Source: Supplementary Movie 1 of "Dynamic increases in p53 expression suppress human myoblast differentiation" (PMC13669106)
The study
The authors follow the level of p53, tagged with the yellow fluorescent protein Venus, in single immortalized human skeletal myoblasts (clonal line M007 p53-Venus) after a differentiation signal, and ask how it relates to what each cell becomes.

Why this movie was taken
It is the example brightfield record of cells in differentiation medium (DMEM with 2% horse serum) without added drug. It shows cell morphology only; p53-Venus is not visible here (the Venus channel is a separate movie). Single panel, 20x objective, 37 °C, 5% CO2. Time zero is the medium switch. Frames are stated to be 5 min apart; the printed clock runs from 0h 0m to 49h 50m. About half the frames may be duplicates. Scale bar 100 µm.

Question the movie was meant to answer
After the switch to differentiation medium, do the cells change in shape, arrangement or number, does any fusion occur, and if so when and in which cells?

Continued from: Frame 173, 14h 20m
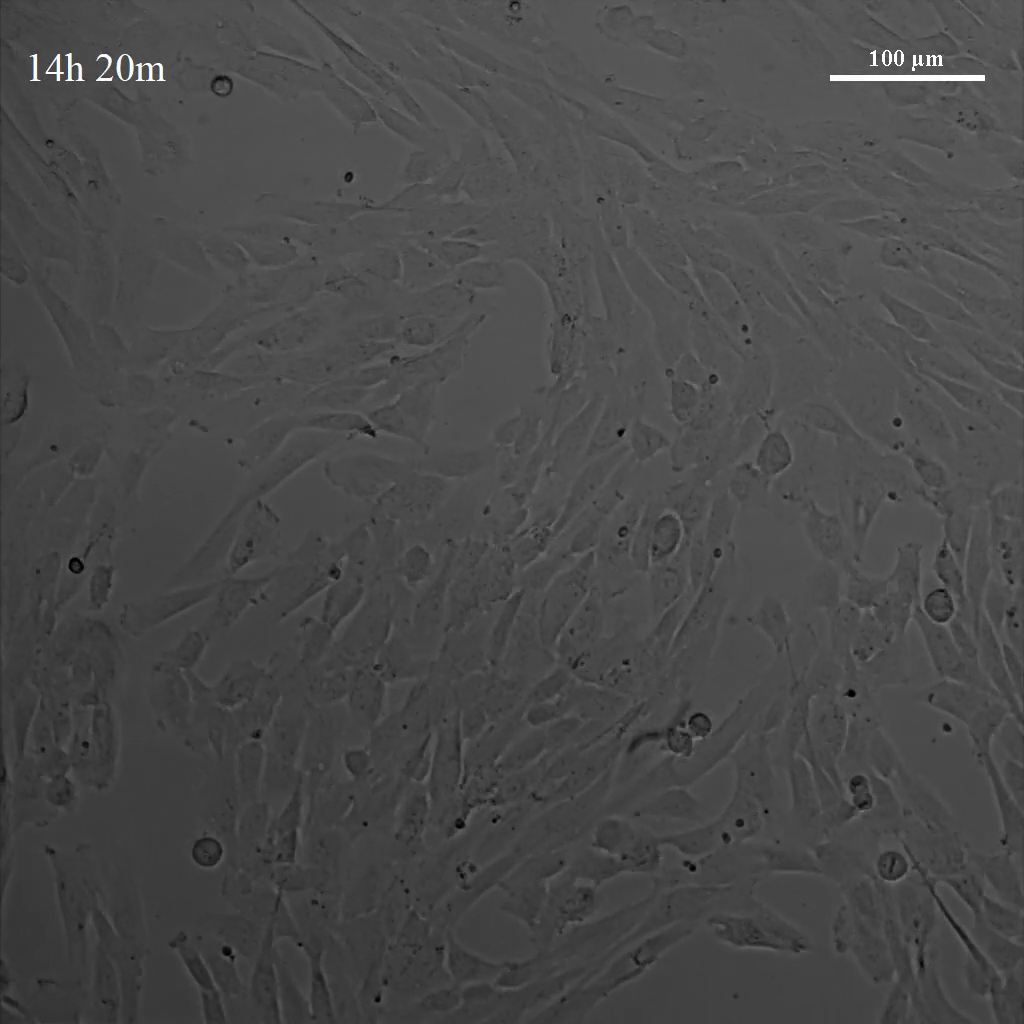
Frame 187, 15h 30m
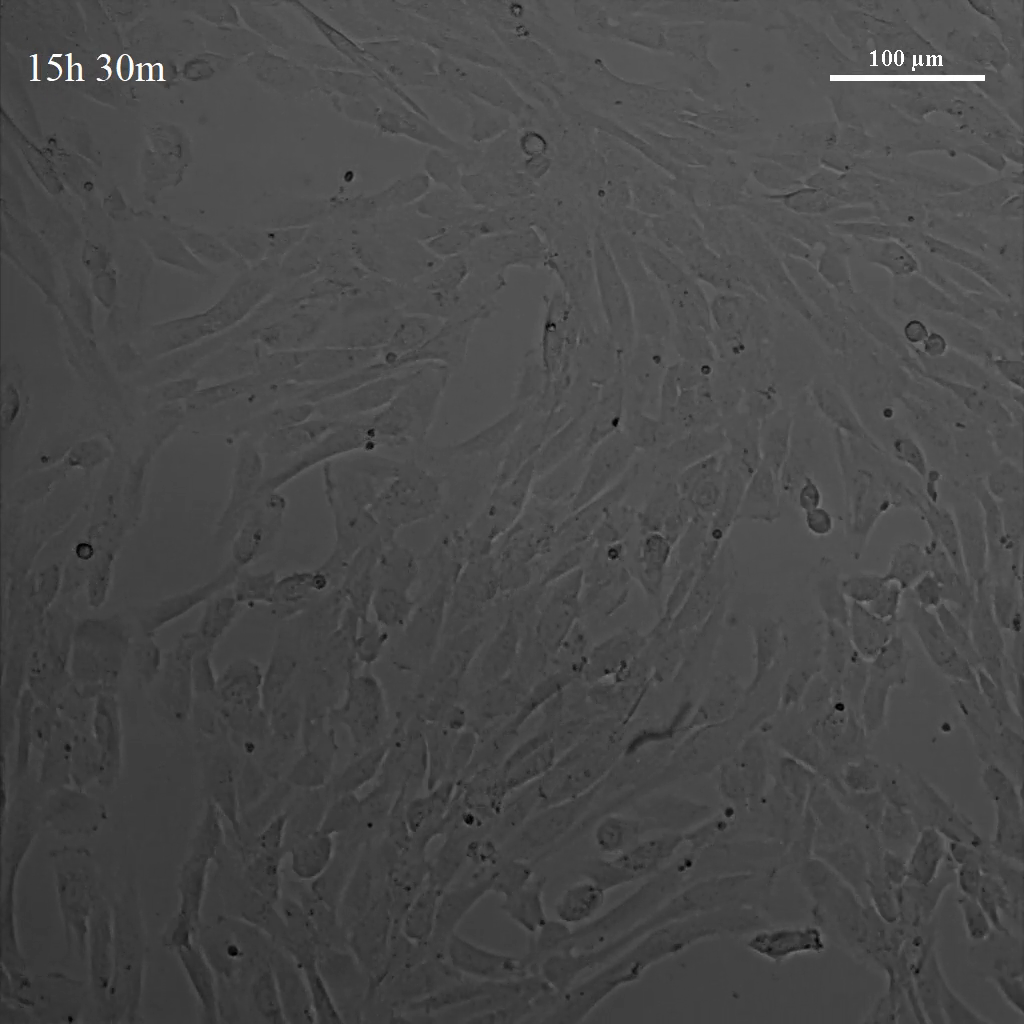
The myoblasts divide repeatedly over these 70 minutes, so low serum is still not holding this population out of the cycle. At least eight cells split, confirming most of the mitoses suspected at 14h 20m. The sphere with the dark central band is two cells by 14h 30m, so the band was probably a metaphase plate. The lower-left sphere is also a pair by then, and the two compact cells right of centre are pairs by 14h 45m and 14h 55m.

New cells follow: one by the gap right of centre is round at 14h 55m, elongates by 15h 20m and is pinched in two at 15h 30m. Daughters generally spread within 10 to 25 minutes, quickly restoring adhesions, and rejoin the sheet as separate cells.

The upper-left sphere instead flattens after 15h 5m with no division seen, perhaps a loosely attached cell re-spreading. At the bottom, a spindle shortens into a dark, knobbly body: retraction, early rounding or death remain possible. I see no fusion or myotube.

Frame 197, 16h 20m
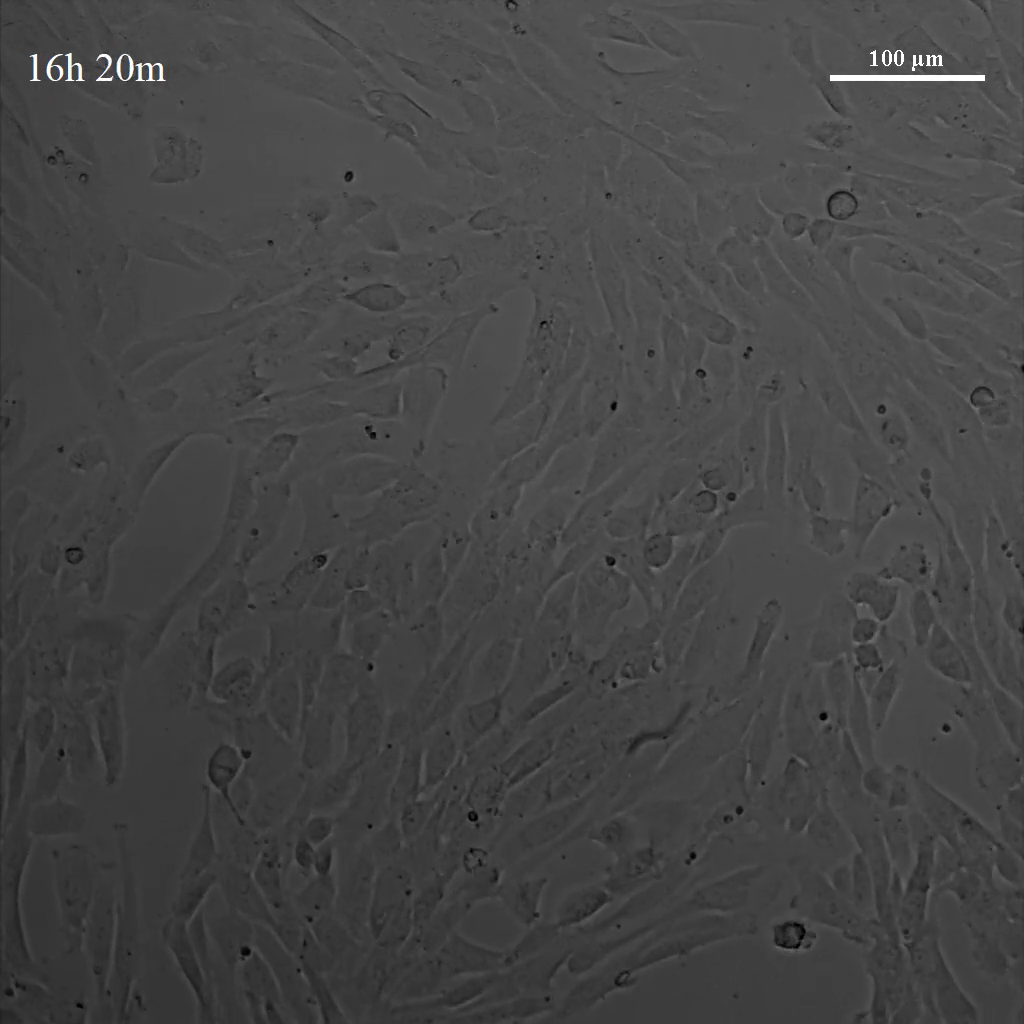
The myoblasts are still completing mitosis 16 hours after the serum cut, with at least six divisions in 50 minutes. Beside the right-hand gap, an angular cell draws into a sphere by 15h 45m and is two bodies at 16h 10m, so rounding to cleavage takes roughly half an hour, a normal pace suggesting no prolonged mitotic delay. Cells in the left stream, right of centre, at the lower left and near the right edge also round and split. The left-stream daughters have largely flattened within ten minutes.

At the upper right, two neighbours round almost together; one appears to divide by 16h 10m while the other remains a sphere. Their contact therefore combines separate mitoses, not merging. A newly rounded cell at the lower left keeps a tail, probably an adhesion-anchored retraction fibre.

The knobbly body at the bottom contracts into a dark, rough ball without dividing. This favours death or detachment, though irregular mitotic rounding remains possible. I see no fusion or myotube.

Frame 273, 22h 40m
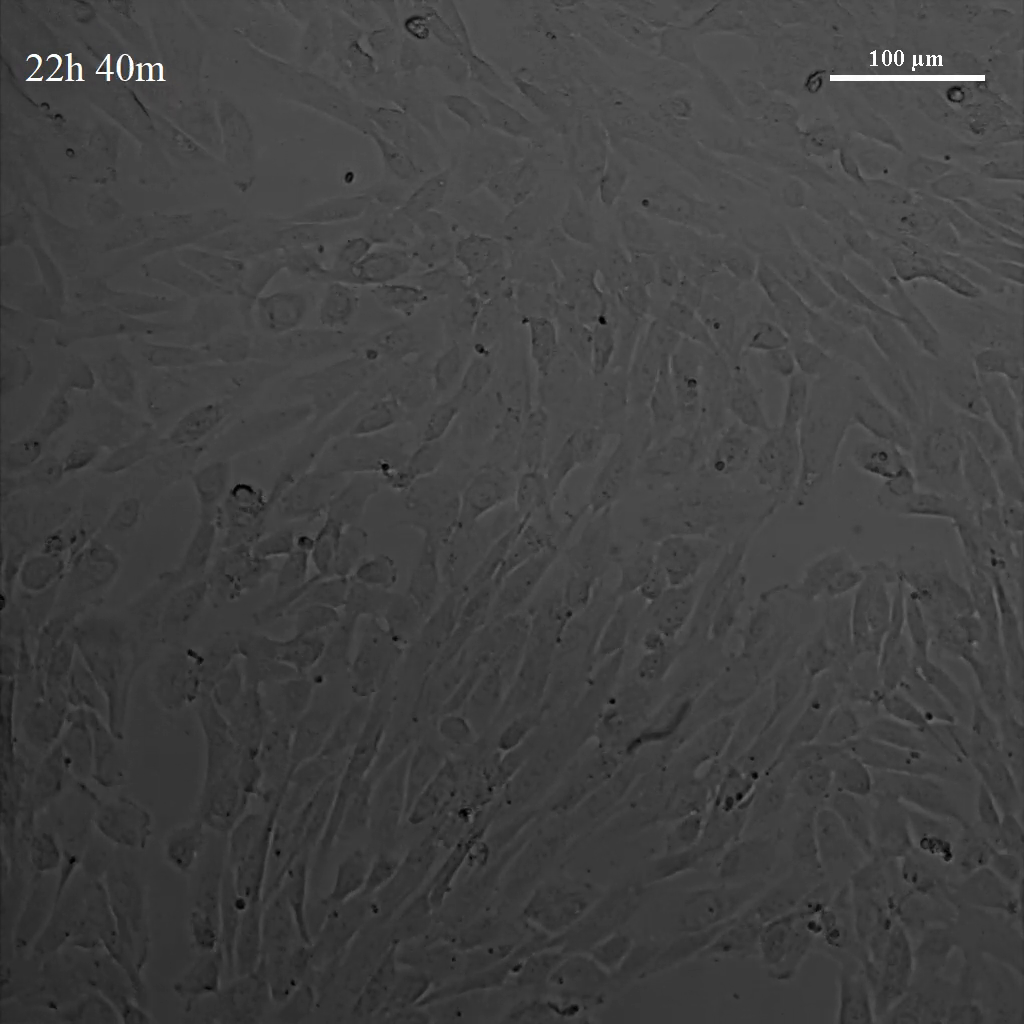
The myoblasts shift toward fewer divisions and more deaths as their sheet closes up, although they have not all left the cycle. Mitosis stays common to about 20 h: two lower-right spheres show central bands consistent with metaphase plates at 18h 25m, and a touching pair lies nearby at 19h 30m. Brief rounding then falls from about four episodes an hour to about one. p21-driven G1 exit or crowding could explain this, but mitoses come in waves. Not every mitosis runs on time: the upper-right sphere left at 16h 20m stays round, about 20 µm across, until it seems to split near 18h 0m, over two hours after rounding.

On the lower right, a dark, blebbed cell at 20h 35m gives way to a knobbly cluster that persists, and clusters near the bottom scatter into fragments, probably apoptosis. The earlier bottom ball instead gave way to a granular, spreading cell by 17h 25m, weakening my suggestion of death.

Spindle cells fill the central cleft and lower-right gap and pack into parallel streams. This increases contacts that could later support fusion, but I see no clear myotube.

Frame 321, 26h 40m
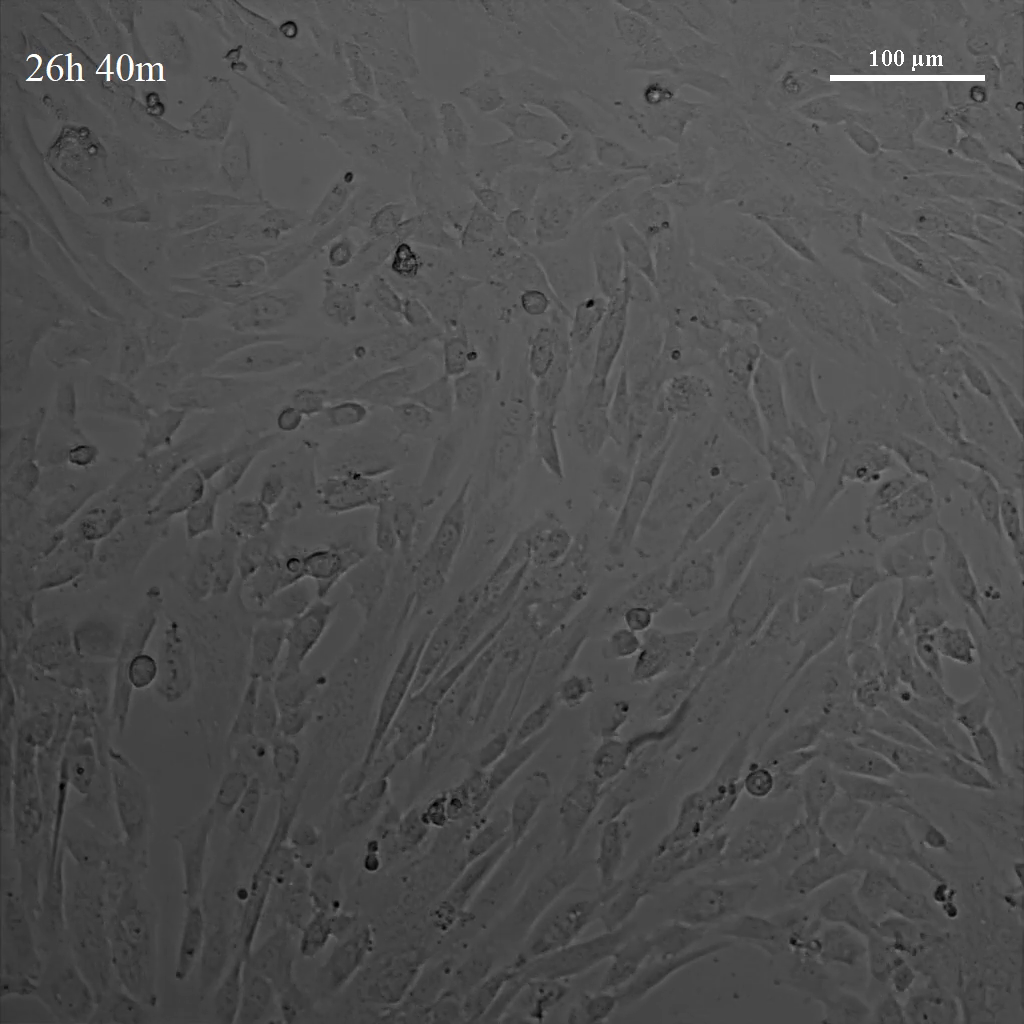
The myoblasts are still entering and completing mitosis more than a day after the serum cut, so the lull I noted at 22h 40m was not lasting exit from the cycle. Rounded cells appear at the lower right at 23h 20m, one with a clear metaphase band, and several cluster there by 24h 0m. Near the left edge, a sphere about 22 µm across at 25h 20m is a smaller body by 25h 55m and flat by 26h 10m, probably after dividing; the small round body beside it was there from 24h 40m and never changes, so it is not a daughter. Residual mitogens probably keep some cells cycling.

Other cells are probably dying. A dark, rough ball at the upper left persists from 24h 40m and becomes lobed without dividing, and knobbly clusters remain in the lower central stream. A granular body appears farther left by 26h 0m and seems to spread, perhaps a loose cell reattaching.

Meanwhile, cells narrow the right-hand gap, and the first hint of fusion appears: at the lower right edge, nucleus-like ovals crowd a smooth strip without visible borders by about 26h 0m, perhaps a small myotube. Long parallel bands at the upper left could be aligned cells or another, but there I cannot count nuclei.

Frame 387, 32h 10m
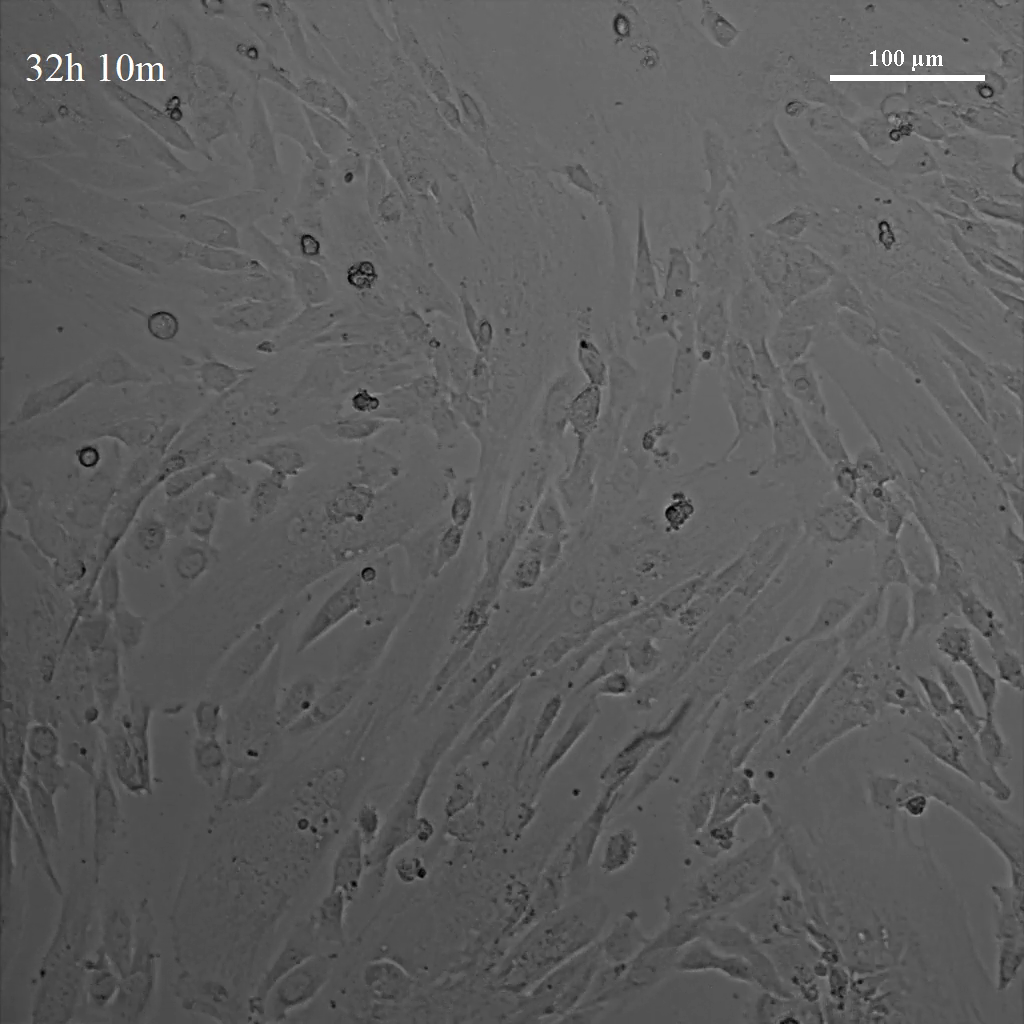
The first multinucleated myotubes become recognisable while other myoblasts still divide or die. At the lower right edge, the smooth strip holds at least five nuclei with nucleoli and no borders between them by 27h 35m, and widens into flat cytoplasm with fine parallel lines, probably actin bundles. At the lower left, a second flat area advances as a lamella about 100 µm across by 30h 20m, and many nuclei crowd its middle by 31h 15m. Overlapping single cells would hardly pack nuclei like this, so fusion has very probably occurred, though no moment of merger is resolved. In other human myoblasts, most nuclei lie in myotubes after two days [PMC5471254].

Division continues beside them. Left of centre, a smooth sphere splits into a touching pair by 31h 35m. Another, large at 30h 15m near the left edge, is followed by two spreading cells.

The granular, flat cell right of centre gives way to scattered fragments by 27h 35m, and a dark, knobbly body beside them persists without spreading, favouring apoptosis. An oval cell left of centre becomes a dark, rough ball by 32h 10m, perhaps dying.

Central cells line up end to end in a long column, but its upper members shorten into distinct bodies by 32h 10m, arguing against fusion there.

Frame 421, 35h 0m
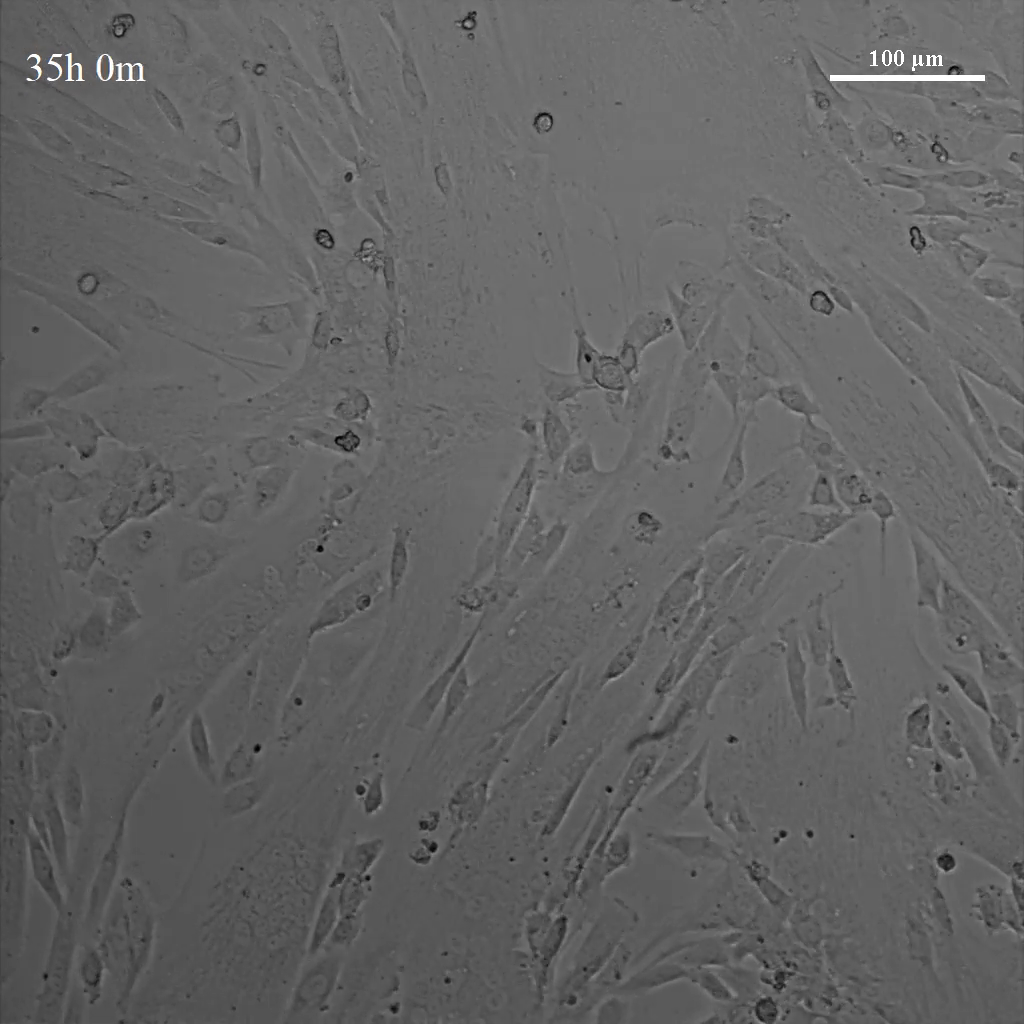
Myotubes enlarge and order their nuclei while the remaining single cells retract and migrate, with little clear mitosis. Left of centre, about ten nuclei, each with a nucleolus, lie packed in one broad, borderless band by 33h 55m, and by 35h 0m they trail along it in a row. This is very probably a flat multinucleated myotube; in other myotubes, microtubule motors gather newly added nuclei and then space them. The crowded nuclei at the lower left and lower right persist, so these are lasting structures. I still saw no membrane merge, so the order in which cells joined is unknown.

The upper end of the central column collapses: its stacked cells shorten from about 33h 35m and gather into a compact knot by 34h 30m, leaving fine strands above that are probably retraction fibres. Unbalanced actomyosin tension after neighbours let go would explain this. The stacked pair left of centre elongates and separates into two spindles, supporting my reading of them as daughters.

The dark ball left of centre stays lobed and undivided for nearly three hours, now favouring death. Two other knobbly clusters lose contrast and look like pale vesicles, perhaps late apoptotic bodies losing membrane integrity, although focus could contribute.

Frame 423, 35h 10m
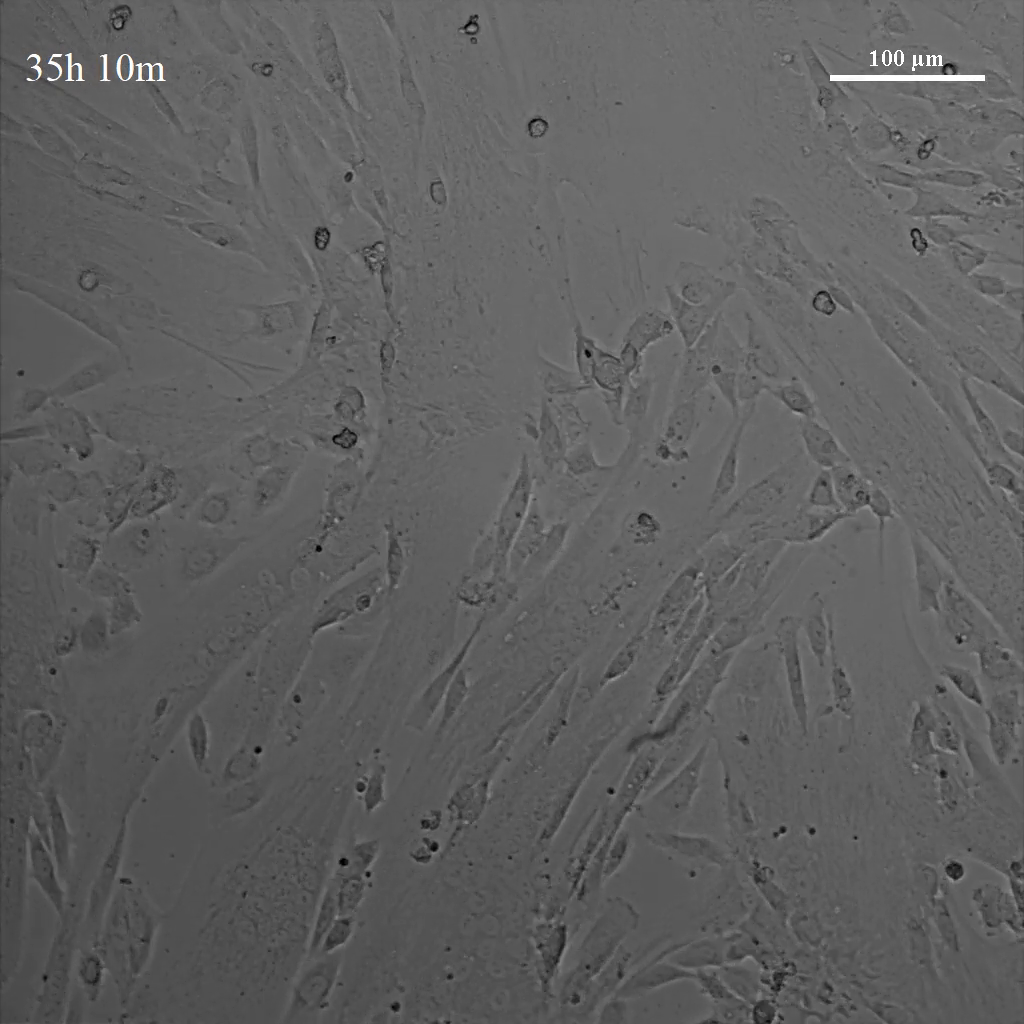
The myoblast sheet barely changes over these ten minutes, and I see no mitotic rounding followed by division, which fits the recent low rate of mitosis but is too short a window to show cell-cycle exit. Remodelling continues at the edges: above the central knot, the thin curved margin in the gap shrinks to a ragged remnant, probably a lamella losing adhesion and being drawn back by actomyosin. The knotted cells keep separate outlines, and a fine strand still tethers them across the gap, so their bunching looks like contraction rather than fusion.

The lobed ball left of centre remains undivided, still favouring death. The nuclei strung along the pale band left of centre, and the cluster at the lower left, hold their places, as expected inside stable flat myotubes. I see no neighbouring cell merging with them, so growth by fusion is not caught in this window.

